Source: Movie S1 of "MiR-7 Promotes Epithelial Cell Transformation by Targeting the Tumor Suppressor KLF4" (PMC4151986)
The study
The authors make stable clones of two human epithelial cell lines, HaCaT (non-differentiated skin keratinocytes) and A549 (lung adenocarcinoma), carrying an empty plasmid (pcDNA), a miR-7 expression plasmid, or miR-7 together with KLF4. They compare the clones in tests of growth, movement and tumour formation.

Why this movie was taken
It is the empty-vector (pcDNA) HaCaT control of the scratch-wound test; companion movies show other clones. Cells were grown to a fully confluent layer, which was then scratched with a plastic pipette tip. The movie was recorded on a Nikon TE300 inverted microscope. It is a single greyscale transmitted-light view, with no fluorescent marker described and no colour code. In the parallel still-image assay, wounds were photographed at 0, 12, 24, 36 and 48 h; the frame interval and total duration of this movie are not stated. No clock or scale bar is visible, and some frames are repeats.

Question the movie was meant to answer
What do control HaCaT cells at the edges of a scratch do over time, and how does the cell-free area change, if at all?

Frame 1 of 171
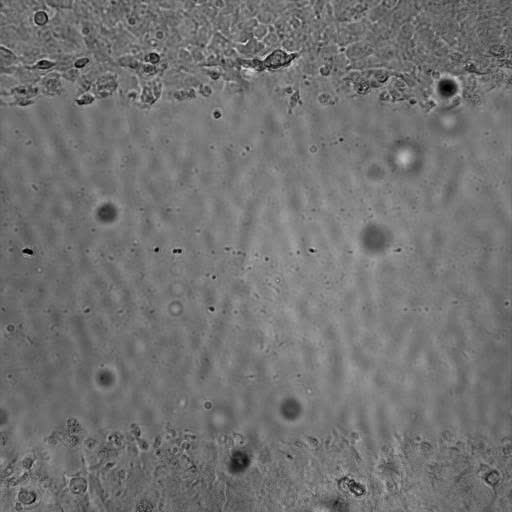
Two sheets of HaCaT keratinocytes now face each other across bare substrate, because the pipette tip has torn away the cells that joined them. Keratinocytes form a cohesive epithelium, coupled to their neighbours by E-cadherin junctions and desmosomes and anchored below by integrins. In other epithelial wounds, losing neighbours frees an edge, and damaged cells release ATP and growth factors; in keratinocytes, scratching is known to raise EGFR phosphorylation [PMC7013594]. Calcium, EGFR and ERK signalling then drive Rac- and Arp2/3-dependent lamellipodia, and border cells pull followers along through their junctions, while division can add cells behind.

This control clone carries only the empty plasmid, so it tests how far that programme closes a gap without added miR-7 or KLF4. Movement and proliferation could both contribute, and the movie alone may not separate them fully.

The layer looks freshly injured and has not visibly begun to migrate. Flat, tightly packed cells persist behind the margins, but both edges are ragged and lined with rounded, granular or shrunken cells, probably crushed or partly detached by the tip. No broad lamellipodia are evident, and no spread cells occupy the gap, which spans nearly two-thirds of the field. The blurred round bodies over it could be detached cells floating above the focal plane or dirt in the light path.

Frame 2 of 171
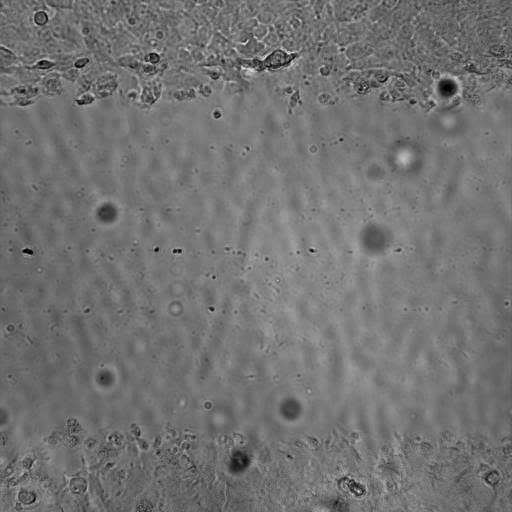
The keratinocytes show no response here because this is the same picture again. Both wound margins keep the same ragged outline, the same shrunken and granular cells still line them, and no lamellipodium or spread cell has entered the gap.

This stillness says little about the cells' biology. The whole field, including the fine texture inside the sheets and every blurred body over the gap, is unchanged, which living cells and suspended debris would hardly allow between time points. The frame can't be read as a measured lag before migration. Border cells may already be going through early calcium and ERK signalling, as in other wounded epithelia, but unlabelled transmitted light would not show it. The freshly scratched state remains the baseline for judging any later advance.

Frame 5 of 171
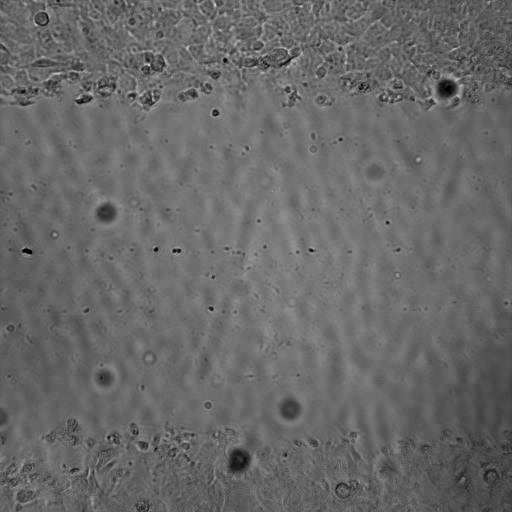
The keratinocytes appear to be repairing and re-spreading within their sheets before they invade the gap. Just behind one margin, a thick, contracted cell has begun to flatten and its neighbours now close around it, while a dark spindle-shaped cell farther along the same margin has also thinned into the layer. Cell outlines look clearer across this sheet, although a small change of focus and lighting could contribute. Probably actin-driven spreading, new integrin adhesions and resealed cell–cell contacts are restoring cells that recoiled when the scratch released tension.

In the opposite sheet, one rounded cell loses its dark outline, by spreading or through the focus change, and an irregular dark one now looks round; its fate is unclear. Granular, damaged cells still line both edges, neither margin has clearly advanced, and no broad lamellipodium is visible.

Some blurred bodies have left, as floating cells would, while several are exactly where they were and are probably dirt in the light path.

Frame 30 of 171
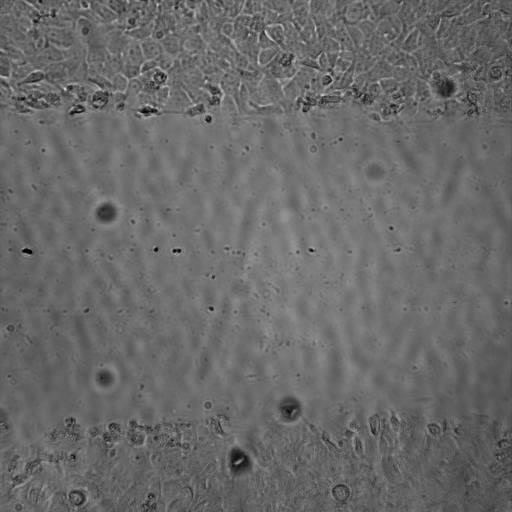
The keratinocytes have switched from repairing their sheets to advancing, slowly and as connected layers. Both margins have moved a little into the gap, most of which is still bare. Along one margin, broad, flat cells fill spaces between the granular clumps and form a smoother front, with a faint thin rim ahead of some clumps. This suggests that healthy cells are spreading past or beneath damaged ones, probably by Rac- and Arp2/3-driven lamellipodia gripping through integrins.

In the opposite sheet, border cells progressively lengthen toward the gap while staying attached to the layer, consistent with front–rear polarity and traction passed through cell junctions. A thin strand also reaches out from one border cell, either a protrusion or a stretched tether.

Spreading and migration best explain this small gain. Some rounded cells persist, but I see no completed division; one rounded cell deep in the first sheet turns dark and granular, possibly dying.

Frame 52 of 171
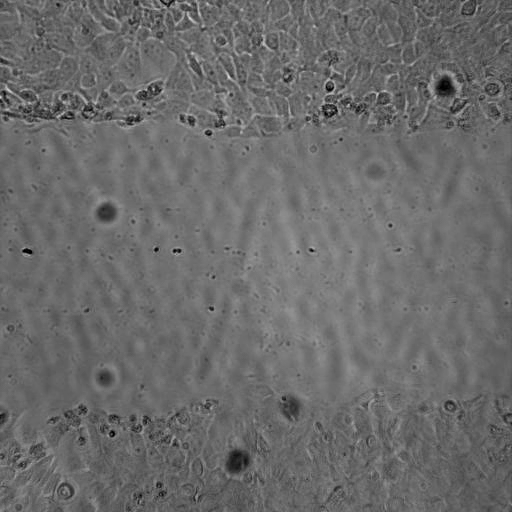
The keratinocytes are now advancing steadily as two cohesive sheets, and the cell-free strip has narrowed by roughly a further tenth since frame 30 while specks on the bare substrate stay put. In the first sheet, broad polygonal cells form the middle of the front. Where clumps still line that margin, thin, faint folds extend ahead of them, probably lamellipodia. Several clumps travel forward with the sheet, supporting the idea that healthy cells crawl beneath them and carry them along.

In the opposite sheet, the margin has become broader and flatter, and one very thin, spread cell lies at or just beyond the front; its link to the sheet is unresolved. A rounded cell near the edge is carried forward too, suggesting that cells behind the front also move. This fits traction at the border transmitted through junctions, with spreading probably stretching the sheet.

Deeper in this sheet, a cell that had stayed round becomes granular and two-lobed, then elongates and flattens into the layer. That is compatible with a division, though two separate daughters are never resolved and a blebbing cell could look the same. Migration and spreading still account best for the gain.

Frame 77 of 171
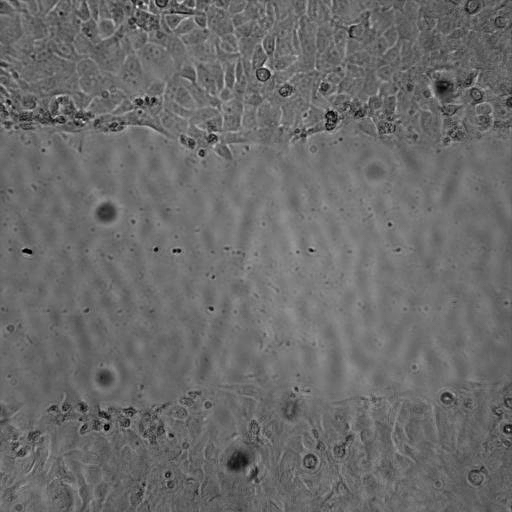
The two sheets keep advancing, but more slowly, and the first sheet's front is now uneven. Its middle pushes ahead as a blunt wedge, where one small leaf-shaped border cell first lies along the edge and then swings round to point into the gap. This cell resembles a leader, although it doesn't clearly pull the others. Beside it, an elongated cell spans a smooth concave edge toward the clump-lined stretch, which lags. Such an edge suggests tension along the margin, perhaps from an actomyosin cable. Cells behind the middle lengthen toward the gap, consistent with traction passed back through junctions.

The opposite front also edges forward behind a thin, straight rim that is probably lamellipodial, and the gap narrows by roughly 5–10%.

Deep in that sheet, a cell that had been round since frame 30 gives way to a close pair that then flattens, a clearer division than the two-lobed cell seen earlier. New rounded cells in both sheets may be entering mitosis, so proliferation may be adding cells behind the migrating fronts.

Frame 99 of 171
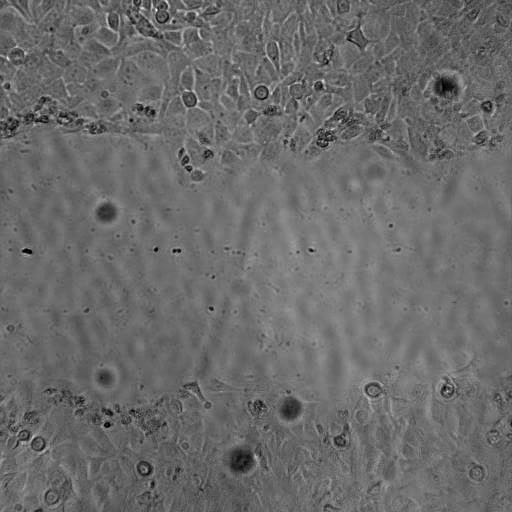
The first sheet is now advancing along more of its front. Where granular clumps used to line the edge, flat cells first span the hollow beneath them, then spread obliquely past them, leaving most clumps behind the margin. This strengthens the idea that healthy cells crawl past damaged ones. The wedge moves on with small granular bodies at its tip, and along its side a border cell stretches from the sheet to the tip as a long, smooth strip, then shortens as neighbours fill the hollow beside it. That looks like a brief spell of leading under tension rather than a lasting leader. The most clump-laden stretch still lags.

The opposite front gains less, and the gap narrows by about a tenth. There, a spindle-shaped border cell rounds up, perhaps for mitosis, and a tailed, polarised cell appears at the edge.

More rounded cells appear in both sheets, so division may be contributing, though I see no clear daughter pairs. One that I suggested might be entering mitosis still looks round and moves forward with the first sheet; such persistence makes ordinary division less certain, and shows movement well behind the front.

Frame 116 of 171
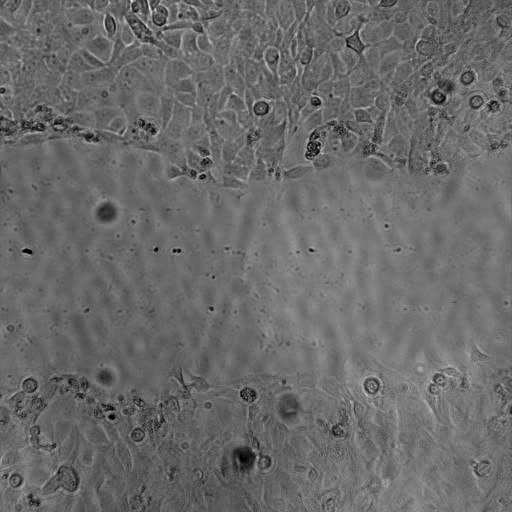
The first sheet advances on a broader front, as cells on either side of the former wedge catch up. The granular bodies at the wedge's tip barely move while flat cells beside them draw level and pass, so the lead has spread along the margin. Farther along, elongated cells come to lie along a smooth, concave edge ahead of a clump that has compacted. This again suggests tension along the margin, perhaps from an actomyosin cable, alongside lamellipodial crawling.

The opposite front gains less in the middle, but across from the first sheet's lagging flank it gains more, although granular clumps line it there too. A thin, pointed cell reaches ahead of it and the tailed cell moves forward. The gap narrows by about an eighth overall, most in the middle.

Division now has better support: behind the first front, a round cell becomes a close pair that then flattens. A round cell deep in the opposite sheet elongates and loses its outline, compatible with division. Near that sheet's edge, another granular cell becomes two small round bodies, which could be daughters or dying fragments. The long-lived round cell in the first sheet still neither divides nor flattens, so mitotic arrest or poor adhesion now looks likelier than ordinary mitosis.

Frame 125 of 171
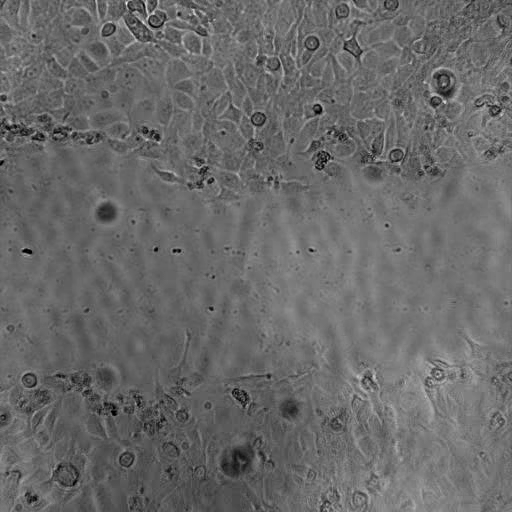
Division now adds cells right at the wound while both fronts keep crawling. In the opposite sheet, the border cell that had rounded up by frame 99 elongates into a close pair, then loses its round outlines and flattens, the sequence expected when a mitotic cell splits and its daughters re-attach. Nearby, the two small round bodies I noted are both still there, unequal in size and unspread beside flat cells; daughters would be expected to re-attach, so dying fragments are at least as likely. In the first sheet, a cell right behind the edge domes up and rounds, and others farther back do the same, probably entering mitosis. The long-lived round cell still only drifts forward.

The middle of the first front gains slightly, while its clump-lined flank barely moves. Opposite, one border cell progressively sends a long, thin process into the gap, probably exploratory, and another lies stretched along the margin. The gap narrows by only several percent. Migration still explains this advance most directly, because new cells add material but must spread to cover substrate.

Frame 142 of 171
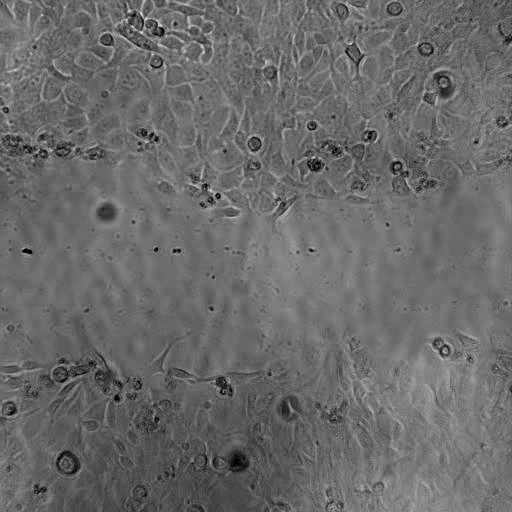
Both sheets now advance together, so the gap narrows by roughly an eighth to a fifth. In the first sheet, flat cells move beyond the granular bodies that led the middle, while slender cells now lie at the front. The leaf-shaped cell shortens, flattens and merges with neighbours filling its hollow, and even the clump-lined flank creeps forward.

Opposite, a border cell's thin process fades, then a process reappears with its body pulled out into the gap. Such cycles suggest probing followed by integrin-based traction. Beside it, elongated cells form a taut-looking chain along the margin, perhaps under actomyosin tension.

Deeper in both sheets, round cells give way to close pairs of small, flatter cells, supporting division. The first-sheet cell I thought was entering mitosis near the edge stays round, then becomes a dark, two-lobed body and leaves a small round cell with a smaller partner. That sequence fits a division just behind the front, although a shrinking, dying cell is not excluded. At the opposite front, the two compact round bodies shift around each other but still do not spread, which further favours dying fragments.

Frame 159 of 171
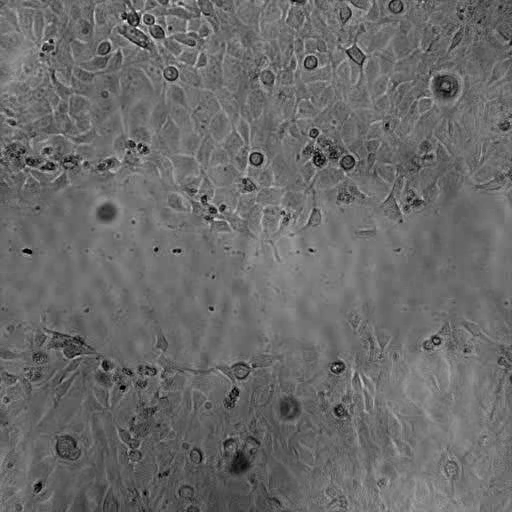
Both sheets keep closing the gap, which narrows by roughly a fifth in the middle and a little more at the clump-lined flank. In the middle nearly all of this comes from the first sheet, while the marginal chain opposite hardly moves; at the flank both sides advance. There, flat, pointed cells now emerge ahead of the granular clumps, further supporting crawling beneath or past them.

In the middle of the first front, a spindle-shaped cell throws a long, forked process into the gap. It is soon gone, and broad cells with a thin, curved rim occupy the edge; another slender process later appears. This looks like probing followed by lamellipodial spreading, while neighbouring border cells become triangular.

Opposite, a border group moves forward behind a straight, taut-looking edge. A spindle-shaped cell in the marginal chain rounds while still linked on both sides, perhaps entering mitosis. Deeper, a round cell gives way to a close pair, probably daughters, but a cell much larger than its round neighbours becomes lobed and then granular, so blebbing or death is possible. The two compact bodies at this front stay small and unspread, further favouring dying fragments. Migration and division therefore continue together, without closure yet.

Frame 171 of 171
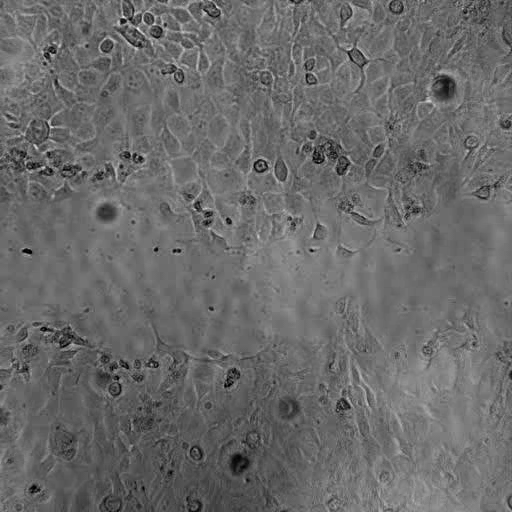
Both sheets keep closing the wound, and division again occurs at the margin itself. In the opposite front, the rounded cell in the marginal chain splits into a close pair that flattens while the chain moves forward. This supports my mitosis reading and shows the edge staying linked through division. Beside it, the pointed border cell extends a long process, and its base merges into a smooth concave edge.

In the first sheet, flat cells right of the middle spread well ahead of the clumps, with thin arcs between their anchored tips, consistent with actomyosin tension. Deeper, two round cells become clear pairs, and one near the clumps rounds up amid radiating strands, perhaps retraction fibres at mitotic entry. The long-lived round cell remains undivided. In the opposite sheet, the large lobed cell fades to a granular remnant, so it probably died.

The gap narrows by roughly a further tenth. The movie ends on repeated frames, so the final stillness isn't arrest. Control HaCaT cells therefore substantially narrow the wound by cohesive migration, with division contributing cells, but leave it open.

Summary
HaCaT keratinocytes close a wound as connected sheets: border cells crawl into free space, probably using lamellipodia and integrin adhesions, while junctions keep followers attached. Only frame numbers are available, and each picture is held for about four frames, so no absolute speed can be given.

At frame 1, bare substrate spans nearly two-thirds of the field between ragged, damaged margins. By frame 5, cells behind one margin seem to re-spread without clear advance. By frame 30 both margins have moved slightly, and they keep advancing to frame 52. From frames 77 to 125, the first sheet leads in the middle, initially as a blunt wedge that neighbours then catch up with, while the opposite sheet gains more across from the lagging flank. Both sheets contribute to frame 142; the middle of the next gain comes almost entirely from the first sheet. If pictures were taken at even intervals, the gap closes nearly twice as fast from frames 99 to 159 as from 30 to 99.

A possible division is seen by frame 52 and clearer ones by frames 77 and 116, when round cells become close pairs that flatten. A border cell of the opposite sheet divides by frame 125 and another by frame 171. Some cells probably die. The wound is still open when the movie ends on repeated frames.

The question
Control cells at the scratch edge first seem to re-spread, then extend thin rims and processes, elongate, and advance while mostly staying attached to their sheets. The cell-free area shrinks by roughly two-thirds: its width falls by about three-fifths at the clump-lined flank, about two-thirds in the middle, and more where the fronts lie closest, but the sheets do not meet.

The movie answers the descriptive question clearly; compare frames 1, 30, 99, 125 and 171. It answers mechanism only partly. Cohesive migration best explains the advance, and division adds cells, but their shares are unmeasured. The movie alone gives no rate and says nothing about miR-7 or KLF4. In the companion HaCaT movies, the miR-7 wound is closed at the last frame and the miR-7+KLF4 wound is still open, but both start narrower than this one and intervals are not stated, so they can't be ranked from one movie each.

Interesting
1. *Movement declines with distance from the wound.* From frames 99 to 171, a persistent round cell near the middle of the first front moves about four-fifths as far as that front, whereas a star-shaped cell deeper in the sheet moves about a fifth as far. Patches of the layer around them show the same fall, so it isn't peculiar to cells lying on top. The sheet may stretch or gain cells between them. Fairly sure of the gradient, not of its cause. Test: track labelled nuclei with and without division blocked.

2. *Do damaged cells hinder closure?* The clump-laden flank of the first sheet advances only about two-thirds as far as its middle, while flat cells elsewhere emerge past clumps. But in the opposite sheet the clump-lined stretch advances at least as far as the clump-poor middle, so clumps alone don't explain the lag; deeper local injury might. Weak evidence either way. Test: use a death dye, and compare scratches with barrier-removal gaps.

3. *The opposite margin stays linked through division.* A rounded cell in a taut-looking marginal chain divides by frame 171 while the chain advances. Junctions and perhaps an actomyosin cable may preserve tension. Division is likely; the cable is a guess. Test: image E-cadherin and myosin, then cut the edge by laser.

